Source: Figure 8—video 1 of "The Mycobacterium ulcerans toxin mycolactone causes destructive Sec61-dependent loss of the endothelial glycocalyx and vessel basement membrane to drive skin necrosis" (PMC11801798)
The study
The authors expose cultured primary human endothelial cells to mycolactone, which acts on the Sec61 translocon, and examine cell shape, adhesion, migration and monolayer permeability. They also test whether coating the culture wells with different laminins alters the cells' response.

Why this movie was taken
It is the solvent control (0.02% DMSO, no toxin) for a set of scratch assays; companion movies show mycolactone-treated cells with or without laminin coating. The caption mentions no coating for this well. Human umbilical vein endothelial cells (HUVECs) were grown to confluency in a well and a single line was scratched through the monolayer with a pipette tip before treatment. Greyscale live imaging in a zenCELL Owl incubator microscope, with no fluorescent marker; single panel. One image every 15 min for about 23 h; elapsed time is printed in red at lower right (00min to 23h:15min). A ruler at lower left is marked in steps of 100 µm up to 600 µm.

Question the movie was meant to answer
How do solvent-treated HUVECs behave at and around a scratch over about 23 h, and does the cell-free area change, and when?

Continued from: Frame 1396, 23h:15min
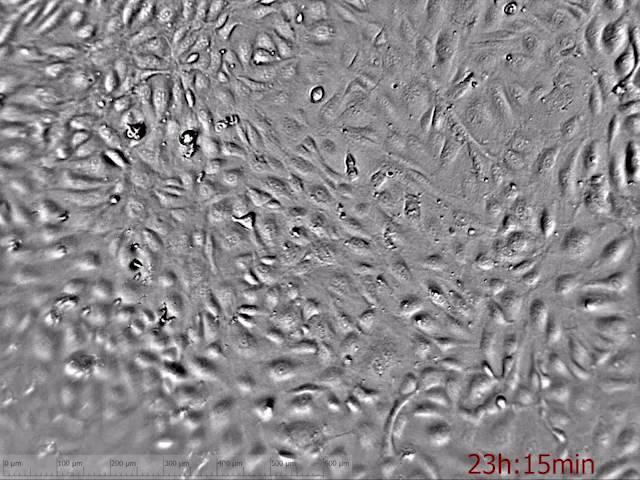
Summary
HUVECs behave as a linked sheet: edge cells crawl on integrin-based adhesions, and junctions probably keep followers attached. At 00min the scratch leaves a bare strip about 800 µm wide with rolled, torn margins. Within 30 min the margins re-spread, gaining about 100 µm, and thin lamellae already appear. Broad lamellae then lead both fronts at roughly 30–40 µm/h each, and cell bodies follow. Deep cells behind one margin stream inward at 20–25 µm/h, but those behind the other at only 3–10 µm/h, so that side probably closes more by spreading. The strip narrows to about 500 µm at 3 h, 300 µm at 6 h and 100 µm at 08h30, and the fronts meet by 09h15. Migration and spreading probably account for most of this closure, because only a handful of divisions can be traced before the fronts meet. From about 10h45 net inward movement weakens, probably through contact inhibition. To 23h15 the sheet stays closed but active: cells drift, align, form and lose radial arrays, divide, and some apparently fragment and die, repeatedly behind one margin, without a hole opening. Sustained movement and spreading fit an intact supply of adhesion and matrix proteins through Sec61, although this movie does not measure that supply.

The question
The movie answers clearly for this field. Solvent-treated HUVECs re-spread, migrate collectively from both sides and remove the cell-free area completely. The strip shrinks from the first 30 min, with no obvious pause, and is still open at 08h30. It can no longer be followed end to end at 09h15, so closure takes about 9 h. A smooth patch, possibly thin lamella, makes its exact completion uncertain until cells cover it by 11h45. The frames at 12h45, 17h30 and 23h15 show that closure lasts. One control field cannot show a toxin or laminin effect, variation between wells, or whether the closed sheet is a tight barrier.

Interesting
1. A border cell ran ahead from about 4h30 at roughly twice the front's speed, stalled from 06h30 to 07h15 as it lost its protrusion, and moved on at the sheet's pace once the front drew level. Neighbours may help sustain directed migration. Confidence: high for the event, low for the cause. Test: track many such cells with labelled VE-cadherin and a Rac reporter, with and without junction-blocking antibody.

2. After closure, cells repeatedly form and dissolve radial arrays and fans (near 13h45–16h15, 16h15–19h00, 21h45 and 22h45–23h15). Contractile foci may redistribute tension, though crowding could also align cells. Confidence: high for the patterns, moderate for tension. Test: traction-force microscopy, laser-cutting at a focus, or myosin inhibition.

3. A large granular cell thickened slowly, was round by 12h15, stayed whole and undivided to 18h00, blebbed at 18h15 and shrank to a dense sphere by 18h30. A neighbour with a curved, branched process had already broken into beads at 16h30. The slow rounding makes ordinary mitosis unlikely; the round cell may have died after long stress or a failed division. Neighbours left no visible hole. Confidence: high for the sequence, moderate for death, low for mitotic arrest. Test: image histone, caspase and junction reporters together.

